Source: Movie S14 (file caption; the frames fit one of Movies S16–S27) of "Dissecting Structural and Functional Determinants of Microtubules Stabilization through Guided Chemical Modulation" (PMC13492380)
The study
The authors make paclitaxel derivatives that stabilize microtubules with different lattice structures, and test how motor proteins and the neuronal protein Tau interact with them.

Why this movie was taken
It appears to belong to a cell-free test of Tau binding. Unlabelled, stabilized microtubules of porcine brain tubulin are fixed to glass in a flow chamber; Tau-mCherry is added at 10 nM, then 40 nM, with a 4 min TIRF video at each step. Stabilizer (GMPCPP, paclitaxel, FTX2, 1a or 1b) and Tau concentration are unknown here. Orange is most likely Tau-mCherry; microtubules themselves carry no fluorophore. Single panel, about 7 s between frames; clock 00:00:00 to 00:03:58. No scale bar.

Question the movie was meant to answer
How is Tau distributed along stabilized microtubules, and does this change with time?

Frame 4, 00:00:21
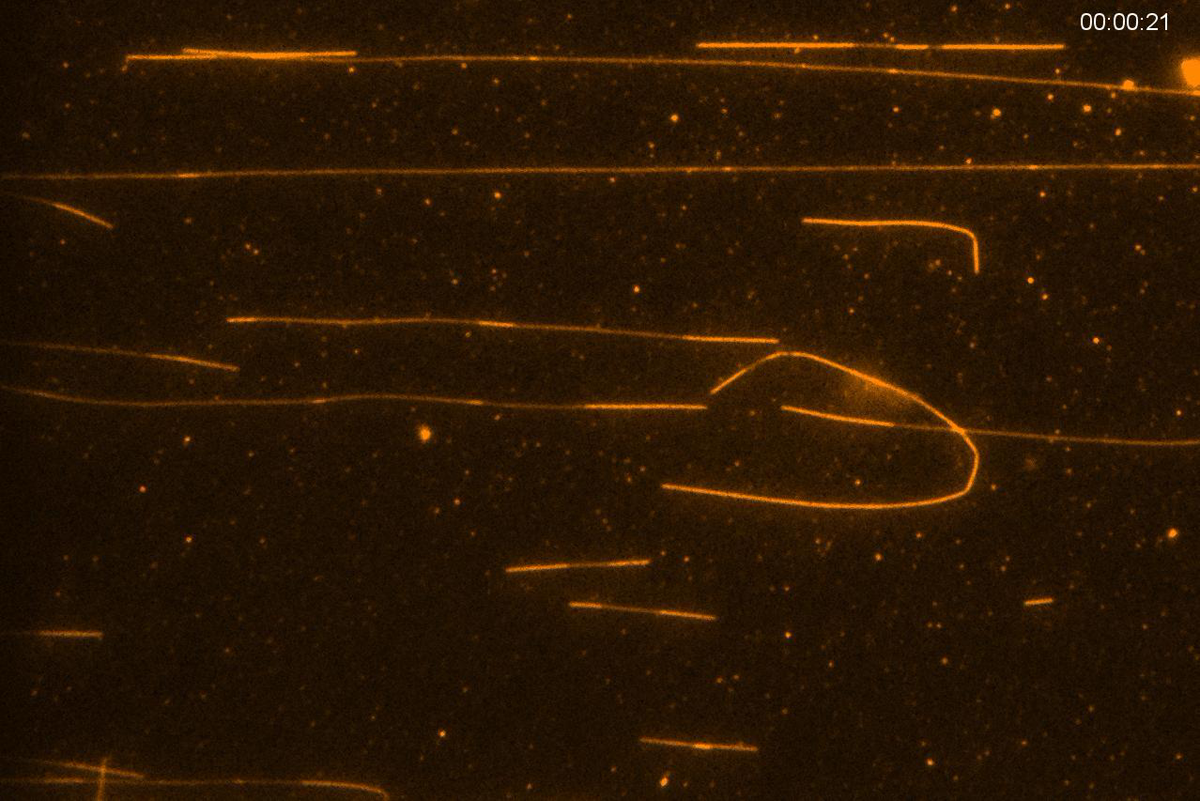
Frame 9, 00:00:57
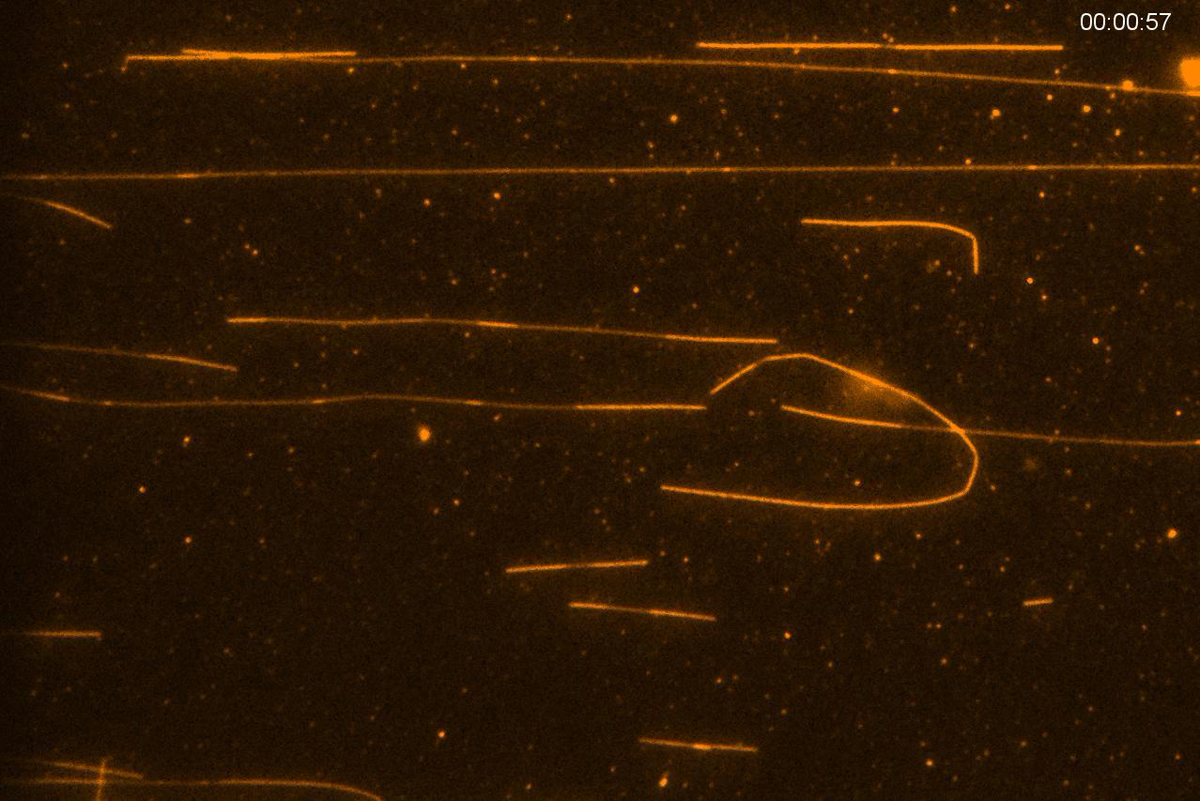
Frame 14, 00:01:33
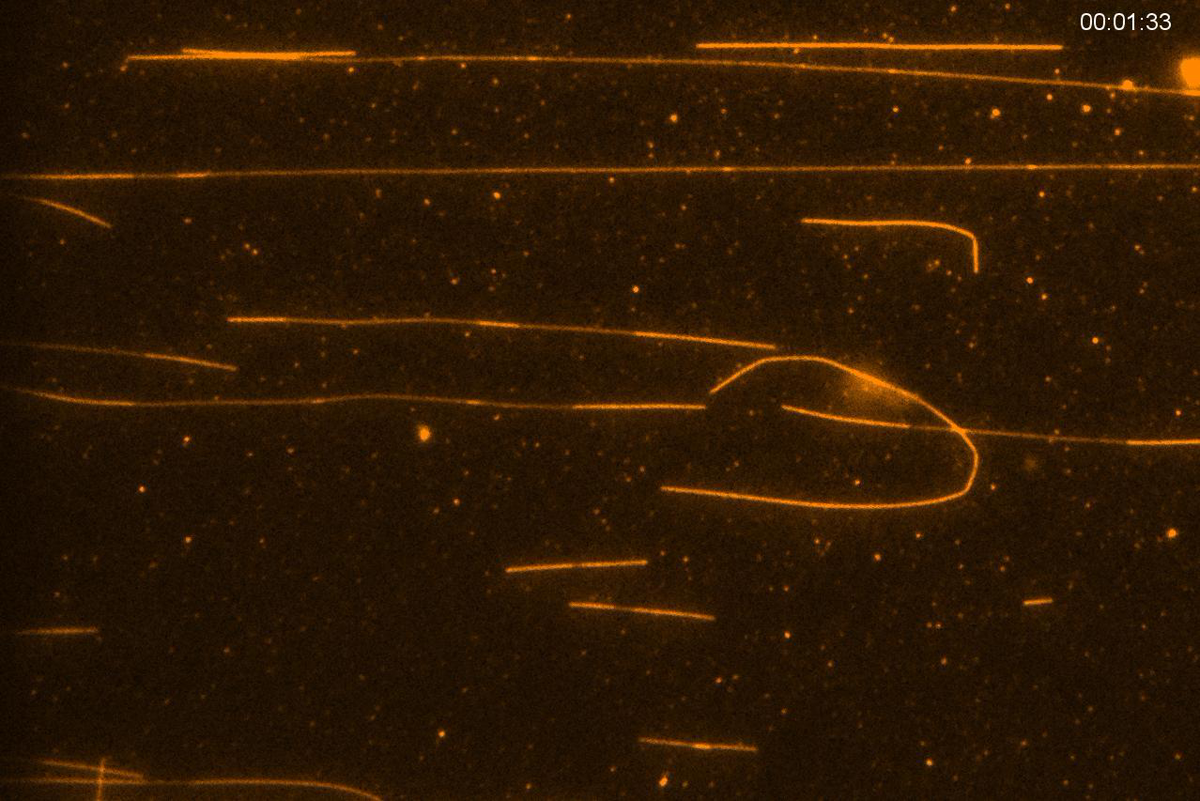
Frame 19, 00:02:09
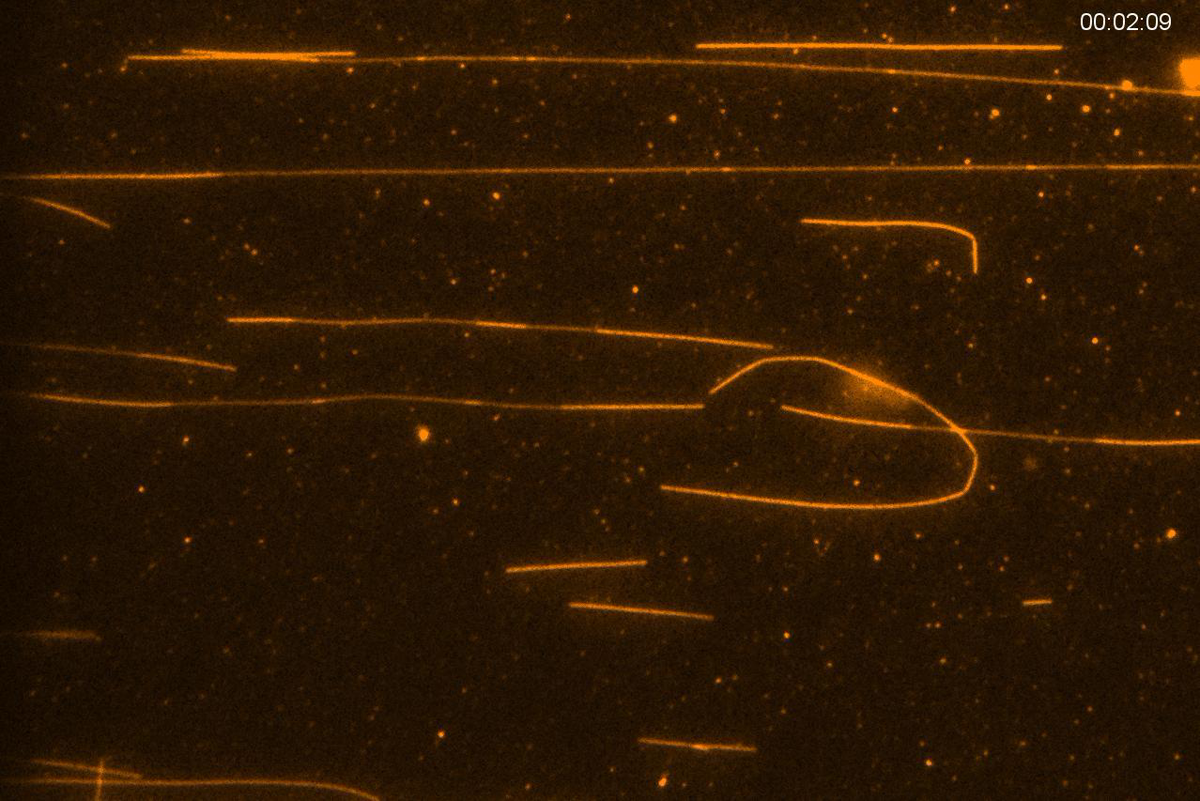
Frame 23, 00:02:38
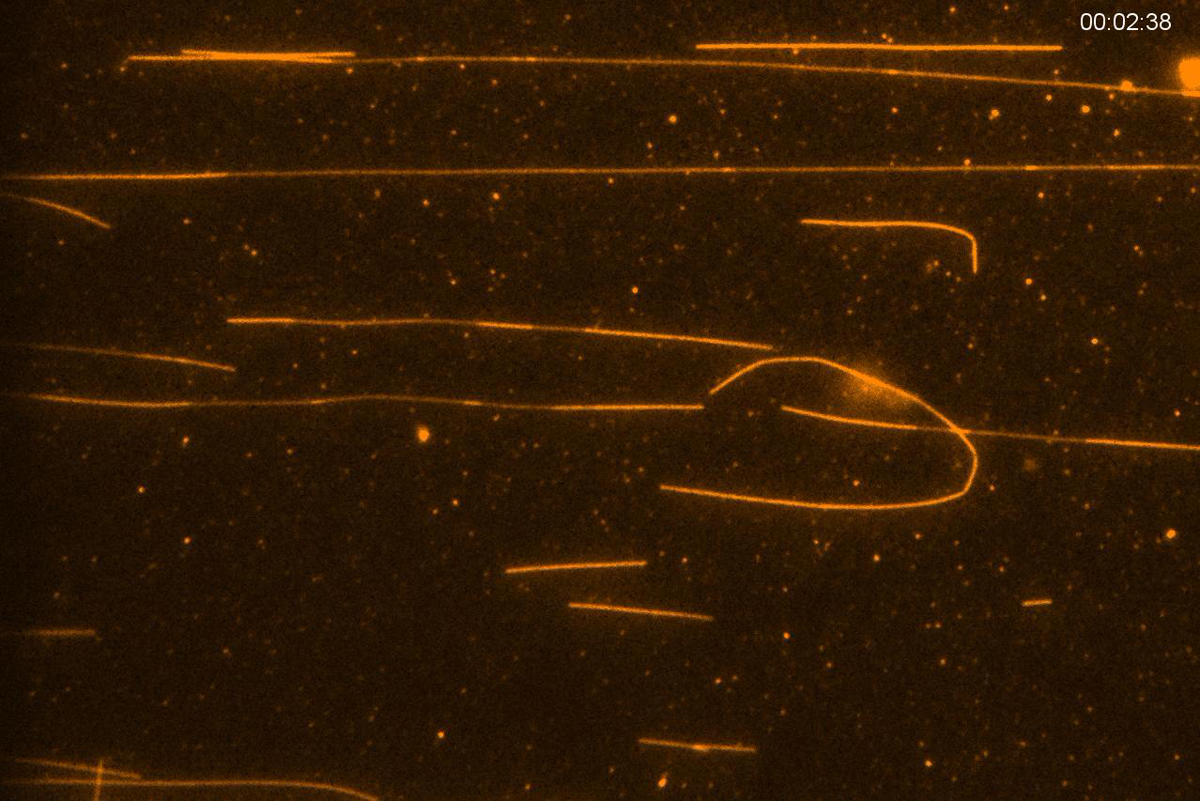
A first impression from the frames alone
Tau's tip segment starts growing faster at about the time the microtubule tip comes loose, suggesting that mechanical restraint may limit dense Tau growth. Seen: the tip segment barely lengthens in the first minute. Around 00:01:12-00:01:19 the tip swings toward the hairpin, and the segment then spreads inward much faster (about 3 µm between 00:01:33 and 00:02:09). Known from other work: Tau envelopes compact an expanded lattice. Inference: a lattice held between glass anchors resists shortening, so losing an anchor would let compaction and Tau spread proceed together. This might help explain why edges stall and restart. Counter-evidence in the same movie: when the crossing filament straightens abruptly at 00:02:09-00:02:17, its edge only creeps on. The tip segment also slows and speeds up again later without a visible release. This is one coincidence, so it remains a hypothesis.

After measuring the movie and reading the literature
Tau front speeds up as microtubule tip loosens
On one microtubule the edge of a dense Tau coat sped up about 2.6-fold in the same 7 seconds in which the microtubule's tip came loose, but the same edge later sped up as much with no release and a second filament's release sped up nothing, so one coincidence does not show that the anchor was holding the coat back.

Tests that failed or could not be run come first. The movie takes a frame every 7 s, so it cannot say whether the tip loosened before the Tau front sped up. Texture on the lattice, which might show whether the anchor blocked sliding before release, was inconclusive: shifts of 0.0 to -0.5 px, with one outlier, against a control error of 1.0 px. No other opened movie offered a test.

The observation itself is real. On the upper filament the inner edge of the dense Tau segment advanced 3.1 ± 1.3 px per frame through frame 11, 12.6 px into frame 12, and 8.1 px on average through frame 19, roughly 34 to 88 nm/s on a borrowed scale. In the same interval the tip, steady until then, swung toward the hairpin and stayed mobile.

The proposed cause is not supported. A speed-up accompanied 1 of 2 testable releases: the crossing filament's front did not accelerate when it straightened. The upper front made an equal jump at frame 23 with no release, +6.1 against +5.9 px per frame. It stalled with the tip loose and was among its fastest as the tip swung part of the way back. At release it sat on lattice that did not move sideways. Speed changed sharply on the crossing filament with almost no lateral motion.

Some measurements leave room for the idea. The coincidence is exact, and the tip end was 0.5 px further in for one frame at release. The tip end retracts in proportion to Tau growth with similar slopes before and after release, which would argue against an axial clamp, but the pre-release part is only about 1 px and may be end loss.

The best explanation is uneven envelope growth with detachment coincidental, helped by shortening, or triggered by a local disturbance, since the hairpin arch shifted too. What sets the speed is inferred, not shown.

Four of four filaments measured at both ends while gaps filled became shorter by 2-11 px, but one already covered end also retracted 5 px. Compaction under Tau is already known, as PMC13619133 cites. What is left as new is one coincidence on one filament. The source text and supplements read do not report it; its main figure images could not be opened. Faster imaging of many releases, with known anchor positions, would decide.

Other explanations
(a) The anchor restrains compaction and so limits Tau spread (the reader's). For: same 7 s interval, -0.54 px at frame 12. Against: 1 of 2 releases, equal jump at frame 23 with no release, stall while loose, front on attached lattice. About 12%; not excluded, because the pre-release sliding test was inconclusive.

(b) Reverse: Tau-driven shortening helps pull the tip off. For: retraction tracks growth. Against: speed-up is not seen before release, and only ~1 px had built up. About 20%, within the best explanation.

(c) Shared local disturbance. For: the nearby hairpin arch also shifts about 1-2 px at x = 790-805 into frame 12. Against: the arch also shifted at frames 7-8 with no speed-up, and fronts elsewhere did not speed up together: 7 of 9 other fronts measured in both periods had ratios 0.3-1.3; the other two were near-static before (0.2 px/frame), one of them tracked unreliably. About 15%, mainly as release trigger.

(d) Imaging artefact. Against: 12.6 px step versus residuals up to 0.5 px, visible in the kymograph. Under 3%.

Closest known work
Nearest opened: PMC13619133 (passages). It cites Siahaan et al. 2022 for Tau displacing taxol and compacting the lattice, which allows cooperative binding. Same: Tau envelopes and compaction. Differs: no anchoring, release or single-front speed test.
PMC13128492 (opened, passages): envelopes on taxol microtubules grow and shrink at their boundaries; no restraint test.
PMC13492380 (source, opened): same assay, mean growth rates only.
Siahaan et al. 2022 itself was not read: not found by search, and the id tried (PMC9613621) was not in the open collection. It may contain more than is cited.
Left as new: one time-coincidence of tip release and front speed-up, without shown cause. Seven searches returned no title or opening on Tau front speed against anchoring.

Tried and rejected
My earlier draft called the frame-12 jump the largest upward one; that was wrong, as frame 23 gives 6.1 against 5.9 (the printed 'largest' label there is fixed text, not a result).

Lattice texture as axial marker: recovers an artificial 1 px shift in noise-free copies, but real data give a 1.0 px control error and inconsistent halves; after release, window shifts of -1.25 to +0.5 px show no clean pattern. So sliding versus end loss is unresolved.

Two-slope fit did not place a break at frame 12 (best index 8).

Shortening as a general claim was narrowed. Four filaments were measured at both ends with growing or filling gaps: U -11.0, H -3.1, G -2.0, C -2.1 px (4 of 4 shorter). Near-covered K changed little at either end (-0.2, 0.0) and G3 by -0.7. Against a simple link: the left end of filament B retracted 5.0 px although its neighbouring segment was already covered from the start. The 4.8% slope on U exceeds the 2-3% I would expect from compaction, so end loss or fading of the bent tip may contribute.

Front tracking at the crossing spot was unreliable (+13, -12 px jumps). The matched Tau control could not be found because file numbers and captions are scrambled; all five openings are used.

